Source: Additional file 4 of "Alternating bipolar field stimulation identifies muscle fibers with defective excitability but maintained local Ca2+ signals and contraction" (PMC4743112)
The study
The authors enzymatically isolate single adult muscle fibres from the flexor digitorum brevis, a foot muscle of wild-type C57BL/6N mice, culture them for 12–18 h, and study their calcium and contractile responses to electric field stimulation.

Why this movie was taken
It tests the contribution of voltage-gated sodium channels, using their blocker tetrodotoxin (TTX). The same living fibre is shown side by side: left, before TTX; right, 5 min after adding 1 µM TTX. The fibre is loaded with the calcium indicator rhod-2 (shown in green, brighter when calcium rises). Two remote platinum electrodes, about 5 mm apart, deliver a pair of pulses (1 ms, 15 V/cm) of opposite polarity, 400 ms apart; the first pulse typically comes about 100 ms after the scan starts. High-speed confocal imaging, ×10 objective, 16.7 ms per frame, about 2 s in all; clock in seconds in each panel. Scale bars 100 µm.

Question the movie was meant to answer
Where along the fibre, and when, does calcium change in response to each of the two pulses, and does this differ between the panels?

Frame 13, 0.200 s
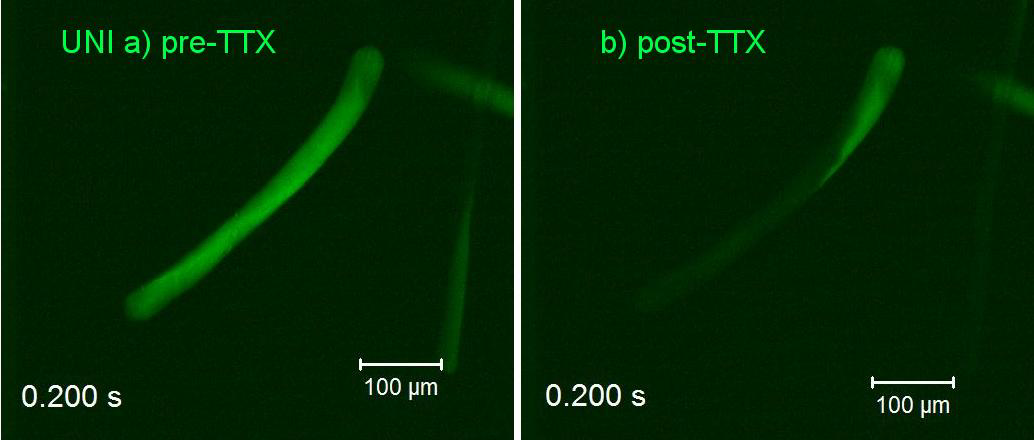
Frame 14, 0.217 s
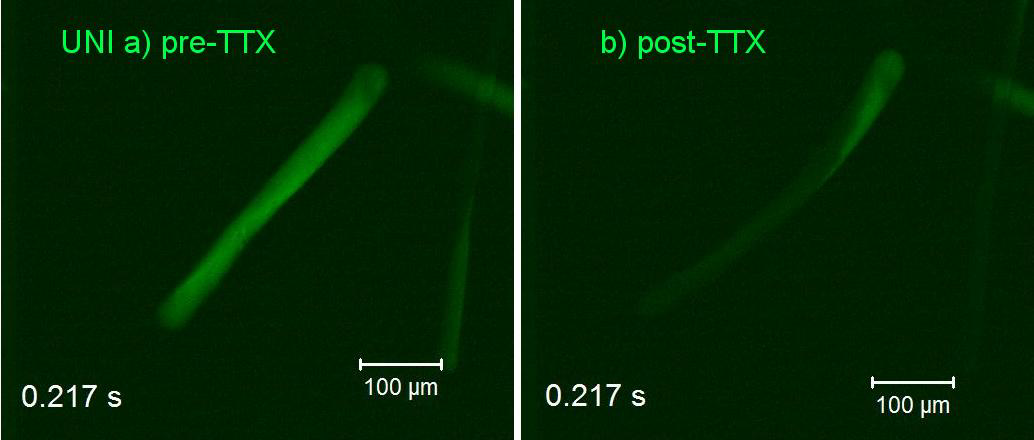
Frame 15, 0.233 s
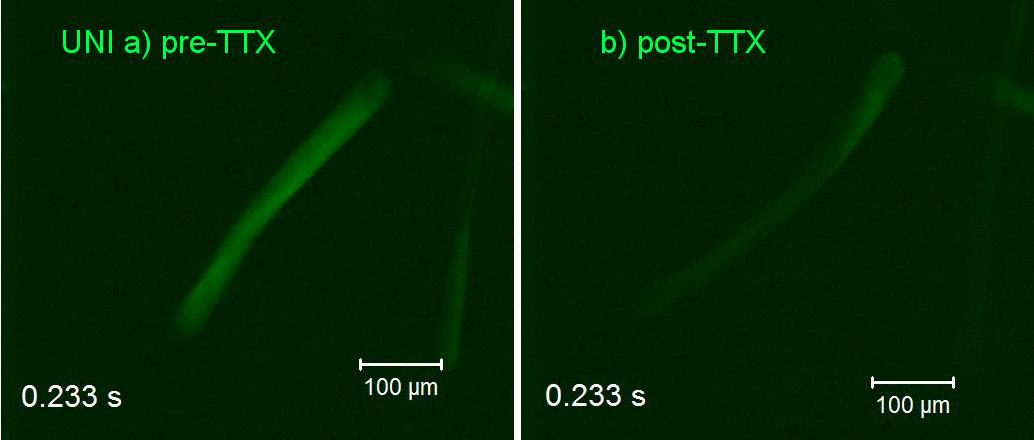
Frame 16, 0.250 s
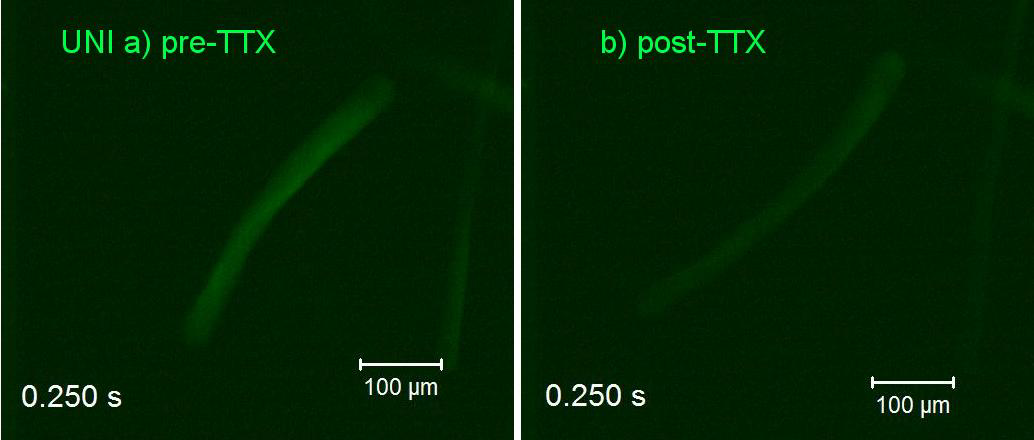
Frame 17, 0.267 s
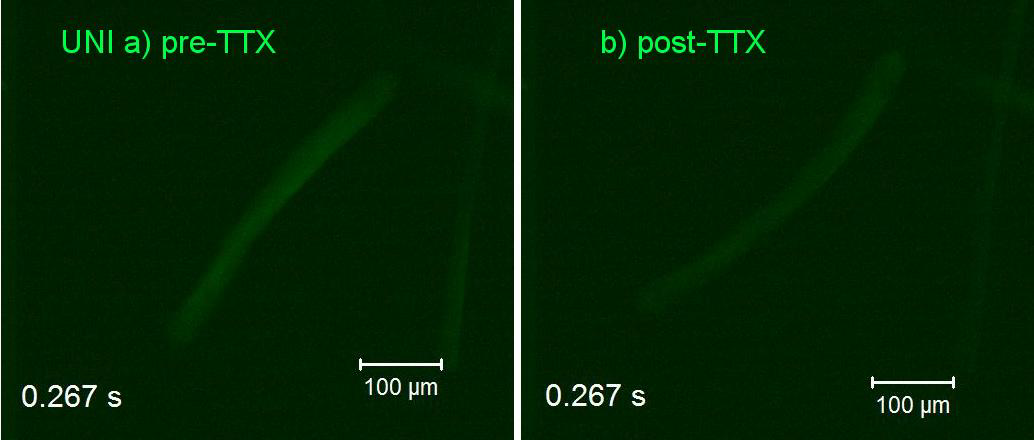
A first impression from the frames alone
Only the near-vertical neighbour swaps its order of ends after TTX, which suggests a slightly rotated field. Seen: at the first pulse the near-vertical neighbour responds at its lower part before TTX, but faintly at its upper end after TTX, and the second pulse is likewise reversed. The oblique fibre brightens at the first pulse in both recordings, so its order is not swapped. Inference: a plain polarity swap between recordings should also have swapped the oblique fibre. A modest change in field direction could do it. After TTX, release at the first pulse at the principal fibre's upper end and outer edge places the cathode broadly on the outer-edge side. A field nearly perpendicular to the near-vertical fibre would favour either of its ends after a small rotation and would polarise it only weakly along its length, matching the faint response after TTX. If so, the two panels differ in field geometry as well as in TTX. That would not explain the principal fibre's loss of full-length release, but it matters for comparing extents and bending.

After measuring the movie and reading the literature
Field direction probably shifted between the two recordings
In one before-and-after pair, one of two bystander muscle fibres swapped which end answered which pulse while its lit side kept its order, which suggests that the electric field tilted slightly between recordings, although the electrodes were never seen and a drug effect is not excluded.

When an electric pulse crosses a muscle fibre that cannot fire an action potential, the membrane facing the negative electrode is depolarised and calcium is released there. In a long fibre that is normally one end; in a fibre lying across the field it is one side, with a small lengthwise component deciding which end joins in. Bystander fibres can therefore act as compasses.

First, what is missing: the electrodes are not visible, there is one before/after pair from one dish, and no repeat with fixed electrodes. A rotated field is an inference.

The swap itself is real in 1 of 2 bystanders. Before TTX the near-vertical neighbour lit in its lower half at pulse 1 (15.4 grey levels) and its upper part at pulse 2 (15.1); after TTX it lit at the upper end at pulse 1 (3.6) and the lower end at pulse 2 (1.6), against noise of 0.2-0.3. The oblique patch answered only pulse 1 and the top patch only pulse 2 in both recordings; they are the ends of one arched fibre. The images register to under half a pixel.

Rotation predicts that lengthwise polarity reverses while crosswise polarity stays. The neighbour lit towards its right at pulse 1 and its left at pulse 2 in both recordings: clear after TTX and in the pre-TTX tapers, weak where the fibre was lit across its width. The principal fibre also bent oppositely on the two pulses before TTX and lit its outer, then inner, edge after. A plain polarity swap is excluded.

The angle measurements are mixed. The neighbour suggests a cathode about 20-40 degrees below horizontal before and -12 to 0 after. The principal fibre after TTX gives +12 to +24 at pulse 1, which contradicts the neighbour, and Additional file 5 fits differ by 20-32 degrees between pulses. So the size of any rotation is unknown, and a non-uniform field or a drug effect stays open. Several bystander signals also shrink after TTX, which rotation need not cause. In Additional file 5, 3 of 3 side structures kept their order, but sodium removal is only a weak control.

The source paper, as read, does not discuss this. Fig. 3 shows another fibre. Fig. 1a appears to show this field with 3 of 3 bystander responses in reversed pulse order, as a true order reversal or swapped labels would give.

The main TTX conclusion is not challenged: pre-TTX release filled the principal fibre's width and length on both pulses. The caution is narrower: in this pair, extent, amplitude and bending should not be compared as though only the drug had changed. I rate the set-up explanation at 68%, and the physics is ordinary.

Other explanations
1) Plain polarity swap between panels: excluded here (both ends of the arch, crosswise side and principal bending keep their order) - 2%.
2) TTX changes which end of the neighbour responds at a fixed field. FOR: the principal fibre's post-TTX angle (+12 to +24) is compatible with an unchanged field; bystander signals shrink after TTX (neighbour 15 to 2-4; arch top 12.6 to 5.8; oblique left tip 12.8 to 0.6, though its right part stays 24.4 to 22.7). AGAINST: passive polarisation at a fixed field should not reverse ends, and anodal excitation should flip the side too. Additional file 5 (3 of 3 unswapped) is only a weak control, as it used Na+ removal in another dish - 18%.
3) Field made non-uniform or weaker (bath level, dish shifted): local direction still changed, so a variant of the best explanation that could reconcile the neighbour and principal angles - included in the 68%.
4) Fibre or image movement: <0.5 px, equal tilt - 2%.
5) Contraction displacement mimicking edge signals: could bias side centroids of 1-5 px but cannot exchange the responding ends - 4%.
6) Unrecorded difference, e.g. panels not a same-setting pair - 6%.

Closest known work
Nearest: PMC4743112 (source, opened) - same fibres and end-alternation, attributed to the field depolarising one end; does not mention the bystander swap or a field change. PMC6282940 (opened) - model of axons in transverse fields, one side depolarised and the other hyperpolarised, pattern dependent on orientation; same physics, different cell. PMC5974370 (opened) - cardiomyocyte Ca2+ thresholds 1.5-1.7 times lower parallel than perpendicular for 50-200 us pulses; same orientation dependence. PMC6053751 seen in search only. Left as new: only the unreported set-up difference in this one movie, no new biology.

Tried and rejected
Counting oblique and top patches as separate fibres: they are one arch. Using absolute field angles: fits disagree by ~20 deg or more between fibres and by 20-32 deg between pulses in file 5, so rotation size is not claimed. Testing whether pre-TTX full-length release was only one-sided direct activation: the principal fibre's transverse profiles at both pulses match its resting profile (FWHM 20-27 px, no opposite edge shift), which argues for real full-width release, though the opposite bending at the two pulses remains unexplained. Mid-fibre side centroids at noise level were not used.

